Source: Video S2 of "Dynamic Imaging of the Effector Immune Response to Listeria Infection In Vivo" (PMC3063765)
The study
The authors use intravital confocal microscopy of the externalised spleen, with blood flow maintained, in living anaesthetised mice to film immune cells in the subcapsular red pulp during infection with the bacterium Listeria monocytogenes (Lm).

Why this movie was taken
It looks at neutrophils around the time bacteria enter the blood. The mouse is a LysM-EGFP knock-in (green): in uninfected mice neutrophils express high EGFP and monocytes intermediate EGFP. 10^7 Lm labelled with Bodipy-630 (red) were injected intravenously behind the eye during imaging. The red pulp also contains autofluorescent material. There is one image panel with labels on the right; the movie is made of successive segments. It opens with "No Infection" (scale bar 100 µm, clock 00:00:30) and ends with a zoomed view labelled "2 hours post Injection" (scale bar 50 µm). Segments in between were not checked. Time-lapse frames in the study were generally taken every 30 s.

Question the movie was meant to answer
How do LysM-EGFP cells behave before and after Lm is injected, and where are the bacteria relative to these cells?

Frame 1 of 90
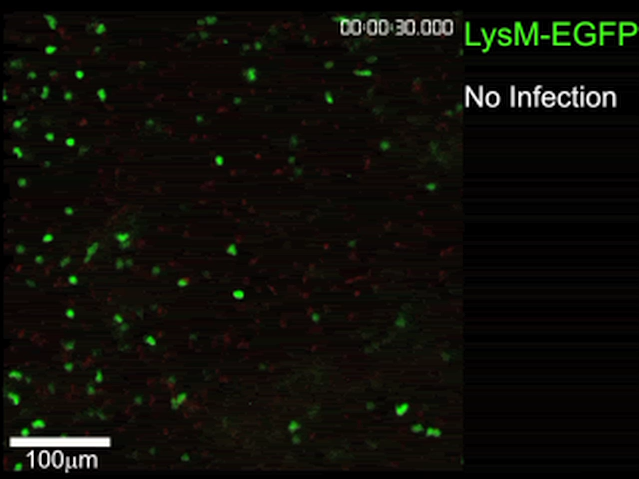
The spleen's red pulp filters blood: blood leaves open-ended vessels, percolates through a meshwork of cords lined with macrophages, and re-enters the circulation through slits in the venous sinuses. Neutrophils and monocytes sit in or pass through this bed, where they can meet blood-borne microbes early. The experiment asks what these cells do when *Listeria* suddenly arrives by that route, and whether the bacteria end up in them, beside them or elsewhere.

Here the tissue is uninfected. LysM-EGFP cells are scattered through the red pulp, mostly singly or in twos and threes, with no large clusters, though they are unevenly dense across the field. The brightest are compact, roughly 10 µm across, and are probably neutrophils; dimmer ones may be monocytes, which express less EGFP, or neutrophils lying above or below the focal plane. Most are rounded, while a few are elongated or irregular, which could mean crawling or squeezing through the cords, but a single frame cannot show movement.

The faint specks in the Bodipy-630 channel cannot be *Listeria*, since none has been injected. They are probably autofluorescent material, perhaps in red pulp macrophages, and set the background against which any later bacterial signal must be judged.

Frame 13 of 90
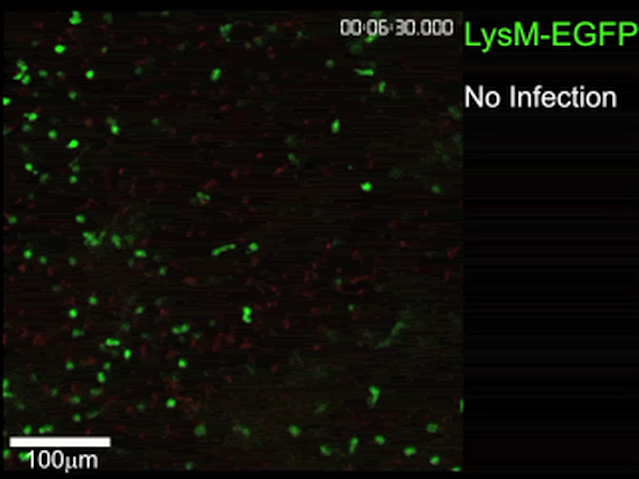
In the uninfected spleen, LysM-EGFP cells are already patrolling: many crawl through the red pulp while others stay put. One bright cell, probably a neutrophil, covers roughly 5–15 µm per minute but curves back on itself, ending only about 20 µm from its start after six minutes. Nearby, round cells barely shift over the same period, so tissue drift cannot explain the crawling. This speed and turning suggest active movement rather than carriage by free-flowing blood, which would probably sweep cells out of view between frames.

Movers change shape as they go, from rounded to bilobed, and one cell that had lingered is now stretched to about 20 µm, perhaps squeezing through the cord meshwork. The rounded cells may be adherent and resting.

Small groups form and loosen, but there is no general convergence, as expected without a shared attractant source. The Bodipy-channel specks remain faint, consistent with autofluorescence.

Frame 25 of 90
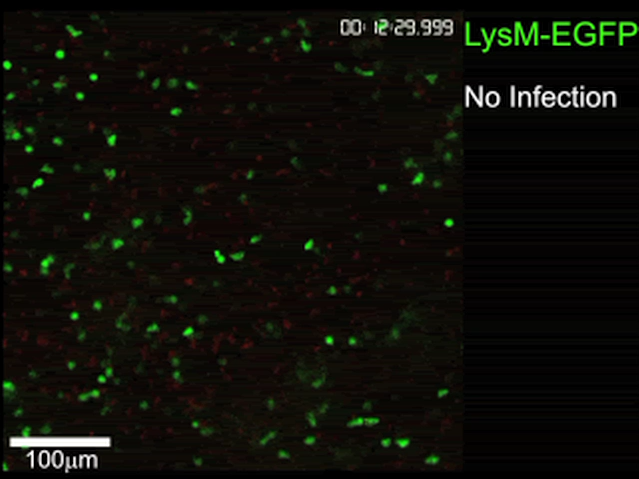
The spleen remains in its surveillance state, but some LysM-EGFP cells now hold a heading longer than the looping cell described earlier. The bright bilobed cell, probably a neutrophil, advances steadily and ends about 60 µm away after six minutes. Another, farther from it, covers about 50 µm in a different direction, passing close beside a neighbour and then separating without settling there. A third follows a wide arc. At roughly 10 µm per minute, step after step, these cells are crawling. Two round neighbours stay fixed throughout, perhaps adherent or lodged.

In crawling neutrophils generally, actin pushes the front while myosin contracts the rear, and this polarity can sustain a run without an external gradient. The differing headings fit such searching, perhaps steered by the cord meshwork, better than a common attractant. Dim cells also appear or fade, probably by crossing the focal plane. No lasting swarm forms, and the Bodipy-channel background is unchanged.

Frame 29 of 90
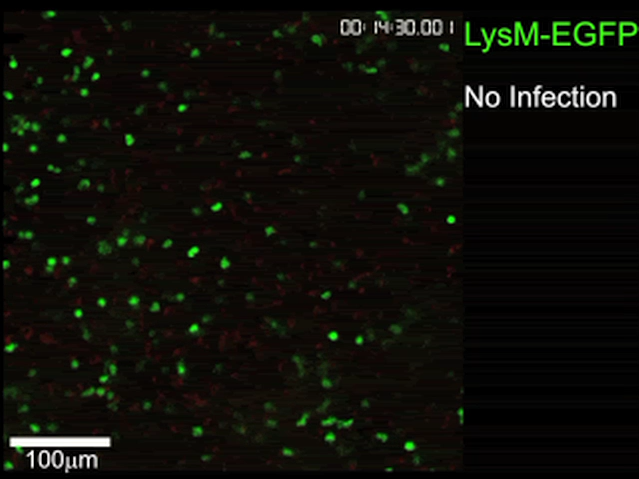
The red pulp is still in its uninfected, searching state, and this interval shows how a cell pulls itself along. One LysM-EGFP cell, probably a neutrophil, stretches over about a minute into a strip more than 20 µm long, with a thicker leading end and a thin tail, then becomes compact near the leading end within 30 seconds. This fits a front that advances while the rear stays held, perhaps snagged in the cords, until myosin contraction frees and retracts it.

The bright bilobed cell beside it heads the same way, covering about 25 µm in two minutes with little stretching and slowing at the end. Another cell, higher in the field, bends and then moves roughly 15–20 µm in nearly the opposite direction, so a shared attractant remains unlikely. Several round cells stay almost fixed. Loose groups persist without visible recruitment, and the Bodipy-channel specks remain background.

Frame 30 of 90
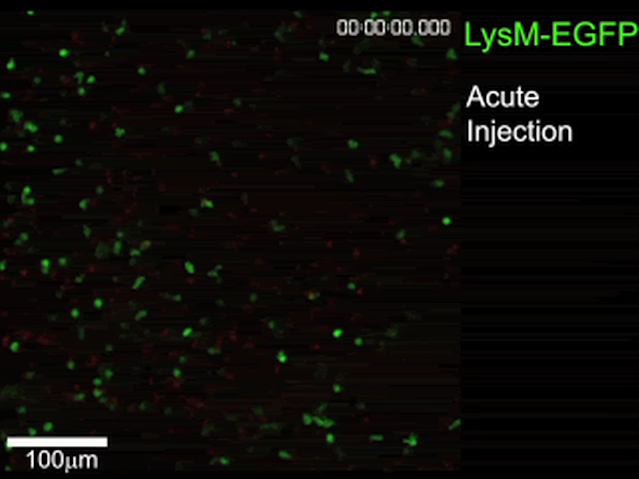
The spleen now enters the acute-injection segment, but its LysM-EGFP cells do not yet show a recognisable response to *Listeria*. They remain dispersed, a mixture of rounded and elongated cells with no new swarm. The clock restarts at zero, so this is a baseline around the time of injection; the label alone does not show that bacteria have reached the red pulp.

This is the same tissue region: a bright round cell, probably an adherent neutrophil, keeps its place near neighbouring dim cells, and a loose group deeper in the field also persists. Other cells have shifted or changed shape, but the unseen gap between recordings prevents these differences from being read as speed or as an effect of injection.

Some faint Bodipy-channel specks near the round cell also persist from the uninfected recording, strengthening the case for fixed autofluorescence, perhaps in resident macrophages. No bright new foci suggest captured bacteria. The brightest EGFP cells are about a third dimmer than in the last uninfected view, and the background falls in both channels, so this is probably a change of focus or imaging between segments, not loss of EGFP from the cells.

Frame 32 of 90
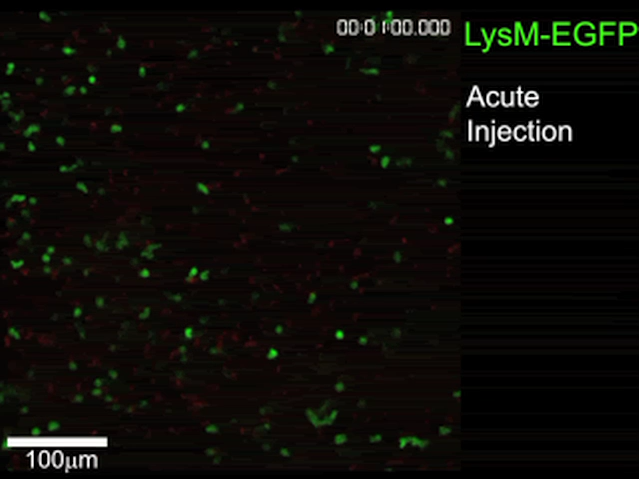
The LysM-EGFP cells go on searching as they did before injection, with no visible switch to arrest or swarming in the first minute of this segment. One cell, probably a neutrophil, stretches into a bilobed form and then rounds up near its leading side, for a net advance of about 10 µm. It repeats the extend-and-retract cycle seen earlier. Two others crawl 15–20 µm and lengthen as they go, while nearby round cells, including the bright adherent one, barely shift, so drift is not the cause.

Near the lower edge, several cells come into contact and form a V-shaped group. This resembles the loose groups seen before infection and is too brief to call recruitment.

One of the crawling cells initially overlaps a Bodipy-channel speck but loses that overlap as it advances. It was probably passing autofluorescent material, as lasting uptake should travel with the cell. Without bright new foci, bacterial arrival remains unproven.

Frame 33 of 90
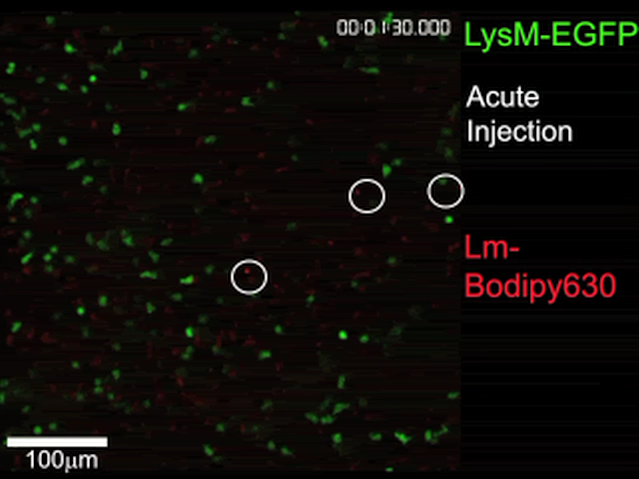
*Listeria* has probably now reached the red pulp, carried in with the blood that filters through its cords. At 1 min 30 s the authors circle three sites and the Bodipy-630-labelled bacteria are named for the first time. The clearest site, near the centre, holds a compact punctum that stands out from the fixed autofluorescence and was not evident 30 seconds earlier. The other two signals are fainter and need to persist or move before they are convincing.

None of the three obviously lies inside a LysM-EGFP cell. The central punctum is tens of micrometres from the nearest bright cell, and the signal at the field's edge is roughly 20 µm from a dim one. Bacteria may be free in blood, or held by unlabelled macrophages or dendritic cells. In mice, marginal-zone macrophages help control *Listeria* in the blood early (PMC4585205), and in another movie of this study labelled *Listeria* sits on a CD11c-EYFP dendritic cell in the spleen for many minutes.

The LysM-EGFP cells show no visible turn toward these sites. Round cells hold their places, others crawl about 10 µm, and the V-shaped group is already loosening, so it was not a stable cluster.

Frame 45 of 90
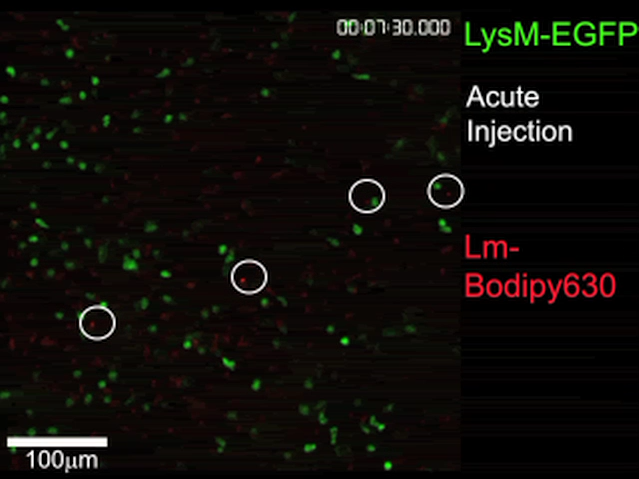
The red pulp is now probably holding *Listeria*, rather than just letting bacteria wash past. The central Bodipy-630 punctum has stayed within about 10 µm of its starting place for six minutes. The other two signals marked with it first shift by about 10–15 µm and then stop, as if bacteria had drifted in and lodged. A fourth, first marked at 3 min, also stays put. Unlabelled macrophages or dendritic cells probably hold them.

One LysM-EGFP cell now meets a lodged punctum. It starts nearly 40 µm away, lies against the punctum by about 3 min 30 s, stays within about 10 µm until 5 min, then crawls off without it. The punctum dims as the cell arrives but remains, and a second cell settles about 10 µm from it at 6 min 30 s. Contact this close without removal suggests the bacterium was already held, unless the two lay at different depths. Another signal, marked at 3 min 30 s, fades within about 90 seconds as a cell enters its site, so uptake cannot be told from loss of focus.

Away from marked bacteria, three or four cells press into a clump about 30 µm long, and a crawler reaches a long-stationary round cell and stays touching it. Either could be chance or early aggregation.

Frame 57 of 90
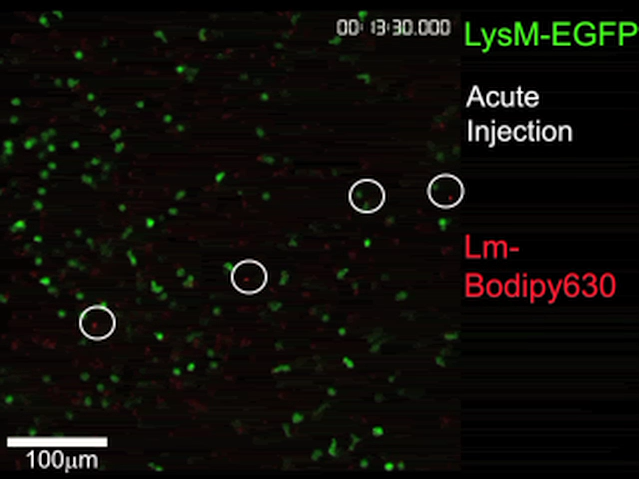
The red pulp goes on holding the marked *Listeria* while LysM-EGFP cells keep searching. Three presumptive bacterial puncta, including the initially uncertain one at the field's edge, remain near their marked positions through 13 min 30 s. Such retention supports capture or adhesion, probably on unlabelled macrophages or dendritic cells, though no marker here identifies the host. A fourth, the one already visited by a cell, grows too faint to follow with confidence.

One LysM-EGFP cell comes up to the central punctum at about 9 min, overlaps or touches it from 10 to 11 min, then moves off while the punctum stays behind. The cell beside the fourth punctum likewise leaves at about 10 min without carrying the signal away. Such close passes suggest the bacteria were already bound or inside other cells, unless they lay at different depths.

The clump noted earlier loosens from about 9 min 30 s as its cells string out. Not all contacts are brief, however: the pair formed when a crawler reached a stationary round cell stays together throughout, and a second such pair lasts several minutes. These pairs hold no marked bacterium and gain no crowd, so they are contacts, not swarms. Other cells crawl tens of micrometres without converging on the puncta.

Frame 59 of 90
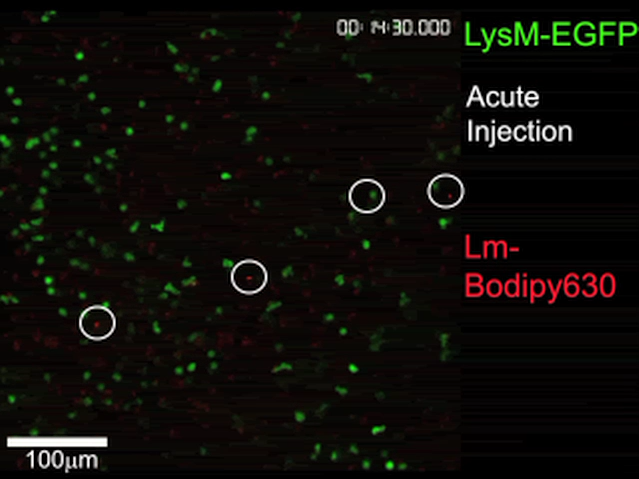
The LysM-EGFP cells are still moving independently while the three marked *Listeria* puncta stay where they were, so 14 min 30 s into this segment there is no visible recruitment toward them. All three puncta remain sharp, and the EGFP-bright cell beside the central one lingers about 20 µm away without visibly engulfing it.

Elsewhere, two touching or neighbouring cells part company: one crawls about 15 µm and rounds up while the other edges the opposite way. A compact EGFP-bright group also strings out into separate cells. By contrast, the pair near the field's edge, in contact since about 6 min 30 s, is still together, so individual contacts can last while no cluster grows around them.

One bright compact cell, probably a neutrophil, becomes wedge-shaped and then three-pronged while advancing under 10 µm. It is perhaps extending competing actin-driven fronts before choosing a path.

One unmarked LysM-EGFP cell overlaps a Bodipy-channel speck throughout the minute. The speck lies where one already stood before injection, and the cell came to it only recently, so this is probably contact with fixed autofluorescent material and not uptake of *Listeria*.

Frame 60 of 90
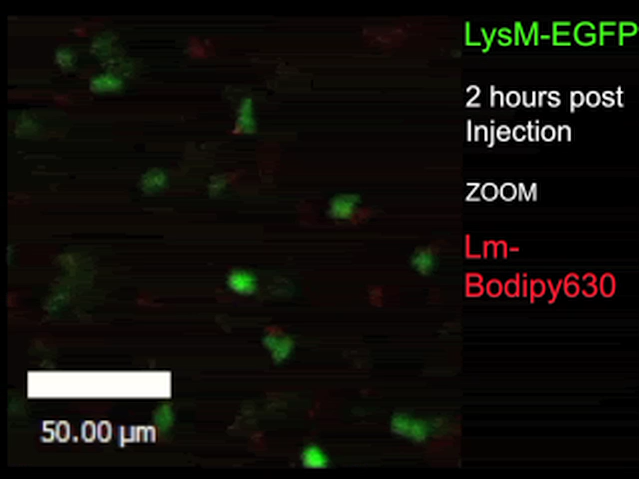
Two hours after injection, LysM-EGFP cells remain dispersed through the red pulp, with no dense swarm in this small field. Roughly a dozen distinct cells, each about 10 µm across, lie singly or in loose groups, at about the density seen in the acute segment. *Listeria* has therefore not visibly drawn them into a large cluster here, though the field may have been chosen by the authors and the skipped hours hide any earlier response.

What may have changed is contact. Several EGFP-bright cells, probably neutrophils or monocytes, now have Bodipy signal touching them: an elongated cell has a spot at one end, another has a small cap, and a third is flanked by patches. This could mean binding, early uptake, or contact with macrophages holding bacteria. Autofluorescence is equally possible, as most patches are faint and diffuse, and higher magnification alone makes contacts easier to see. Signal that travels with a cell would support uptake.

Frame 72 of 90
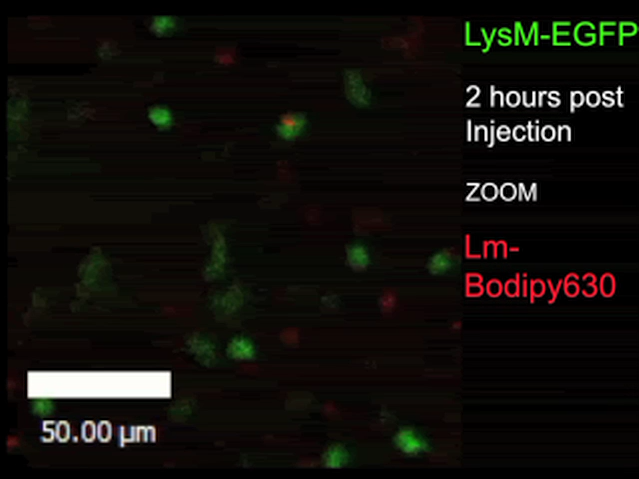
At two hours, at least one LysM-EGFP cell is carrying bacterial signal as it crawls, the strongest evidence so far for *Listeria* binding or uptake. The cell that had a Bodipy spot at one end moves about 10 µm, reverses and later turns again, and the spot goes with it. During the later turns the spot rides mostly at the trailing side, then lies over the cell body, where it may be in a phagosome or on the surface. In polarised neutrophils generally, the rear can gather bound or swallowed cargo.

Two other contacts noted earlier now look incidental: the capped cell and the flanked cell both crawl away, leaving their diffuse patches behind. Those patches are probably autofluorescence or material in fixed macrophages.

Two EGFP-bright cells near the centre join into a strip over 20 µm long, then part. Carriage of signal therefore occurs without arrest or a lasting swarm here.

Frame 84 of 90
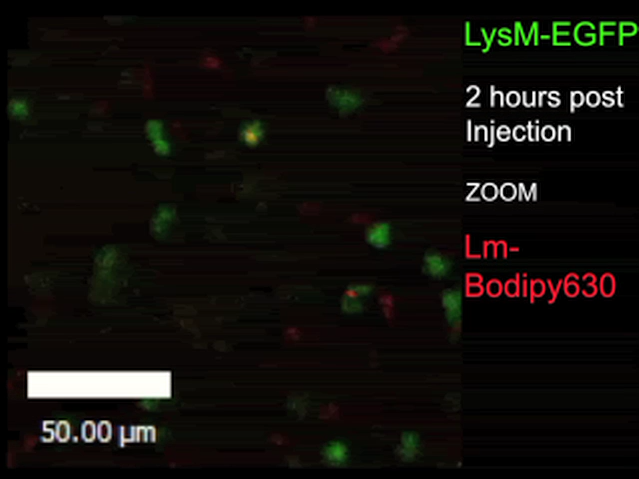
A LysM-EGFP cell keeps hold of its probable *Listeria* cargo through further turns, so binding or uptake now looks firm. It crawls about 10 µm with the Bodipy spot at its rear. When it reverses, the spot lies briefly at the leading end before it trails again. It then swings below the body and finally overlaps it as the cell rounds up. Cargo that shifts as polarity flips suits a phagosome moved by flow inside the cell, though a surface-bound bacterium carried by membrane flow would look similar.

A second cell comes into focus against a stationary Bodipy patch and stays there. It then draws clear over the last moments and ends about 10 µm away, curved around a bright punctum. The patch left behind is about as bright as before the visit, and the punctum is brighter than the patch ever was. That favours a cell that arrived already loaded, or a separate bacterium coming into focus, over one that stripped bacteria from the patch, which may be autofluorescence or material in a macrophage.

The central pair touch again, separate and fade, probably by leaving the focal plane. Contacts remain transient, without visible swarming.

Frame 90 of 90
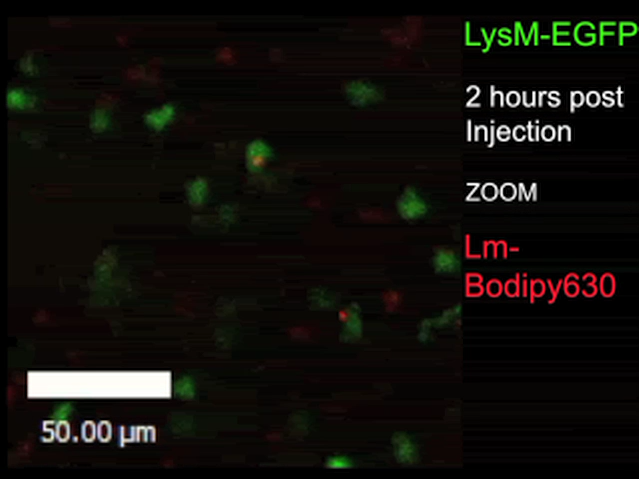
By the end of this sequence, two hours after injection, a LysM-EGFP cell is still holding its probable *Listeria* cargo and still crawling, so carrying bacteria does not stop it. The Bodipy spot shifts from one end to the lower side, then stays within or against the EGFP outline as the cell moves roughly 8 µm. The spot lies on the leading half during part of this run, so steady rearward sweeping alone cannot place it. A phagosome moving within the cell fits, though surface attachment is not excluded.

The second cell shifts about 7 µm together with its punctum, clear of the fixed patch, which strengthens the case for attachment. The patch keeps its brightness, so the punctum was probably not taken from it. Cell and punctum then nearly stall, with the punctum at the cell's edge, suggesting binding or incomplete uptake.

Another EGFP-bright cell stretches, advances about 15 µm and rounds up, leaving a diffuse Bodipy patch behind. New cells enter the view or focal plane, but none converge. Here, contact and probable uptake occur without visible swarming; bacterial killing cannot be judged.

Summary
The splenic red pulp filters blood through macrophage-lined cords, where neutrophils and monocytes can meet microbes early. In the uninfected spleen (0:30–14:30), many LysM-EGFP cells, the brightest probably neutrophils, crawled by stretching, retracting and turning, the faster ones at about 10 µm per minute. Others stayed nearly fixed, and headings differed between cells, so no shared attractant was evident.

In the acute segment, whose clock restarts, the authors first marked presumptive *Listeria* at 1:30. Three puncta stayed near their marked positions to 14:30, so the tissue was probably holding them. Macrophages or dendritic cells, both unlabelled here, are likely hosts: marginal-zone macrophages help control *Listeria* in the blood early (PMC4585205), and another movie of this study shows the bacteria on a CD11c-EYFP dendritic cell. LysM-EGFP cells came against two puncta and left them behind. Small clumps loosened, though a few pairs stayed in contact for minutes.

At two hours, the zoomed cells remained motile and dispersed. One carried a Bodipy spot through repeated turns, and a second later shifted with a bright punctum at its edge, so binding or uptake is likely. The unseen interval hides when this began, and bacterial killing was not measured.

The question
The movie answers partly. LysM-EGFP cells patrol before injection (frames 1–29), a mixture of crawling and fixed cells, and show no arrest, convergence or swarming in the 14.5 minutes recorded afterwards (frames 30–59). Median track speed, fixed cells included, was about 4.7 µm per minute before and 4.1 after, and cells near the puncta did not on average approach them. Early presumptive bacteria lie mostly outside these cells and stay put while cells touch, pass or linger (frames 33–59). By two hours, at least one cell travels with bacterial signal (frames 60–90), and a second probably does (frames 84–90), while most diffuse patches stay behind.

Inside and surface-bound bacteria cannot be separated, autofluorescence complicates faint spots, and the final field is small and possibly selected. The movie therefore does not exclude swarming elsewhere or during the gap; the study's 48-hour movie shows what dense clusters look like.

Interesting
1. LysM-EGFP cells came against two lodged puncta, one at about 3:30–5:00 and the central one at 10:00–11:00, and left both behind. The bacteria may already have been shielded inside a macrophage or dendritic cell. Confidence is low to moderate, because cell and bacterium may have lain at different depths. Labelling both host types and imaging fine z-stacks, with and without depletion of each, would test this.

2. The carried spot shifted between rear, side, body and leading half as its cell turned, without stopping the cell. It could be a mobile phagosome or a surface-bound bacterium. Confidence is high for carriage, low for internalisation. A pH-sensitive bacterial dye plus a membrane label would distinguish them, and tracking loaded and unloaded cells would show whether cargo slows crawling.

3. A second cell lingered at a fixed Bodipy patch, then lay curved around a bright punctum about 10 µm away. The patch did not dim and was never as bright as the punctum, so the cell more likely arrived loaded than took bacteria from a macrophage there. Confidence is low to moderate, since focus changed as the cell appeared. Labelled macrophages and photoconvertible bacteria, converted at the patch, would reveal any transfer.

